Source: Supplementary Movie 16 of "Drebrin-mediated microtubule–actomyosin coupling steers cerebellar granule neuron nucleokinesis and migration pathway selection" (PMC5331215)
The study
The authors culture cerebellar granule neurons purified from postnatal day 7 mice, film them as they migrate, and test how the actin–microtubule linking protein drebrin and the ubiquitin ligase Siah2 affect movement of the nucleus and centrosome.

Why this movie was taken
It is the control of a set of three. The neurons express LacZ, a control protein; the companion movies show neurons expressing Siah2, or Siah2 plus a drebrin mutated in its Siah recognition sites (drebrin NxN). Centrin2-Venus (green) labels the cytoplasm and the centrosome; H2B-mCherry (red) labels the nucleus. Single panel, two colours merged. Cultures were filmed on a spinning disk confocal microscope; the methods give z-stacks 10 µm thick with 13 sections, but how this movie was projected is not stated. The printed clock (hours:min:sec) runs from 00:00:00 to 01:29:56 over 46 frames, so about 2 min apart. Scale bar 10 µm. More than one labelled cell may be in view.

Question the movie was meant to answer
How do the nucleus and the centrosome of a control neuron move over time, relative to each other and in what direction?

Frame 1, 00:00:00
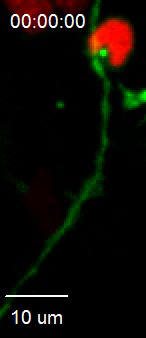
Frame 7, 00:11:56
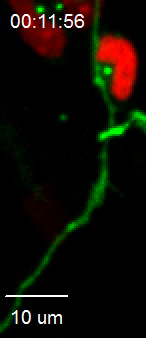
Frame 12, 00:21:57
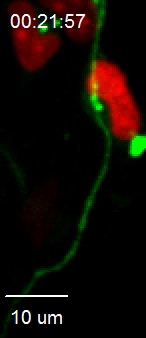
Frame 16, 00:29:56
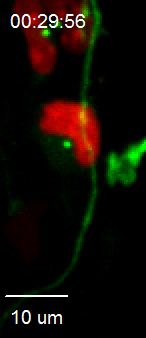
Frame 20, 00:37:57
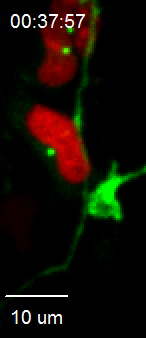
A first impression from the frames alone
A growth cone travels roughly crosswise to its own shaft, keeping pace with the migrating nucleus. Seen: for most of the movie the shaft enters from the side of the route. The cone moves along the route by roughly the same distance as the nucleus (several tens of µm) and stays within a few µm of the nuclear front. The visible shaft shifts the same way. Near the end the shaft is drawn out obliquely and the cone lies just ahead of the leading cytoplasm. At frames 23-24 a faint strand or pointed arm runs from the cone toward the fibre and nuclear front. Established: growth cones normally advance along the axis of their shaft. Inference: sideways travel matched to another cell's nucleus suggests adhesion and towing, active following of the soma, or a parent cell migrating in parallel outside the field. The notes report proximity; the sideways geometry is the clue that separates these options.

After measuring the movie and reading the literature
Neighbour's growth cone shares route, not steps
In one movie, a growth cone from an unseen neighbouring cell reaches in from the side and covers about the same distance as a migrating neuron's nucleus, but it surges and falls back on its own schedule, so steady towing or tracking is unlikely while brief or loose coupling stays open.

What cannot be tested comes first. The cone's parent soma is outside the crop, the view is a flat image, and no other opened movie contains a comparable cone (0 of 4). Cause is therefore untested, and everything below concerns one growth cone beside one neuron.

Granule neurons migrate by advancing the centrosome and then the nucleus. Here a much brighter growth cone from another cell reaches in from the right. The first reader saw it travel across its own shaft, keeping pace with the nucleus.

Net travel matches. Between frames 3 and 42 the nucleus advanced 29.0 µm and the cone 27.3 µm after drift correction. Proximity holds too: the cone centre is within 6 µm of the nuclear front, along the route, in 40 of 42 frames, though only a sliver is visible in several early frames and it overlies the nucleus in frames 27-36. The shaft does lie across the route, and its edge crossing moved 13.4 µm while the cone moved 18.9 µm.

The steps do not match. Over frames 19-23 the cone surged 12.8 µm while the nucleus moved 2.3; over frames 23-29 it fell back 4.6 µm as the nucleus advanced 7.2. Step correlation is 0.00-0.09, against 0.66-0.79 for the neuron's own centrosome. Planted coupling of 0.75 was always detected, 0.5 only 58% of the time, so rigid towing is unlikely but loose coupling is not excluded.

Shaft tilt did not increase as its crossing point advanced in 17 measurable frames, which disfavours a swing about a fixed base and suggests the base itself moved. A parent cell migrating in parallel would do this; it is inferred, not seen. Against a mere common current, another neighbour moved only 6.9 µm while cone and nucleus each moved about 17.5 µm. The narrow crop may also favour objects that stay close.

The faint bridge at frames 23-24 is there, as contact in projection.

The paper plots only nucleus and centrosome; Fig. 8c seems to show this sequence with the bright process unlabelled, and the supplement passages and pages viewed do not address it. The nearest opened papers are granule-cell chains with long contacts (PMC2766073) and axon shafts that zip together (PMC5478281). My reading, at about 60%, is an independently exploring cone whose base shifts along the same route: an ordinary neighbour interaction with one open question.

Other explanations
1. Intermittent or elastic towing by adhesion (about 14%). For: projected contact at frames 23-24; net match closer than the other neighbour's. Against: step r 0.00-0.09; retraction for 12 min while the nucleus advances. Rigid, continuous towing is excluded at coupling of 0.75 and above.
2. Active following of the soma by the cone (about 8%). For: proximity. Against: the cone is ahead of the front in 28 of 42 frames, and the best lag has the cone about 4 min before the nucleus (r 0.51, p 0.26).
3. Cone leads or pulls the nucleus (about 4%). For: lag sign. Against: not significant, one event.
4. Match mainly from drift and crop selection (about 12%). For: about 7.7 µm of shared drift and a narrow field. Against: 27-29 µm remain.
5. Branch of the same neuron (about 2%). Against: much brighter than the neuron's faint cytoplasm, and its shaft leaves to the right (a check picture).

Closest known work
PMC2766073 (opened in passages): zebrafish cerebellar granule cells migrate in chains, with contacts between cell pairs lasting 95.3 min on average in wild type and 36.8 min in Cadherin-2 mutants. Same: granule neurons in long contact moving the same way. Differs: soma chains in vivo; here a cone of an unseen cell, with no step coupling.
PMC5478281 (opened in passages): axon shafts in culture zip and unzip by adhesion against tension. Same: shafts shifting through shaft contacts, without their growth cones. Differs: shaft against shaft, no migrating soma.
Listings only, not opened: PMC2322981, PMC11178813 and PMC10924819. Seven searches of the open subset found no paper on a migrating neuron towing another cell's growth cone; search matches titles and abstracts only. What is left as new: only this one cone-beside-nucleus example with its measured steps.

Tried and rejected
Drift as the whole cause: rejected, 27-29 µm remain. Strong zero-lag coupling: rejected against the centrosome control and planted coupling. Lagged coupling: r 0.51, p 0.26, not significant. Fixed-pivot swing: disfavoured, tilt does not rise; measured over only 12 px of shaft, so slopes are coarse. General same-way migration as a sufficient cause: weakened, the measured neighbour moved 6.9 µm. My earlier 20 µm shaft shift (frames 1-42) was dropped because the cone, not the shaft, lies at the edge before frame 19. A check segmentation merged fibre pixels in some early frames; its gaps there were not used.

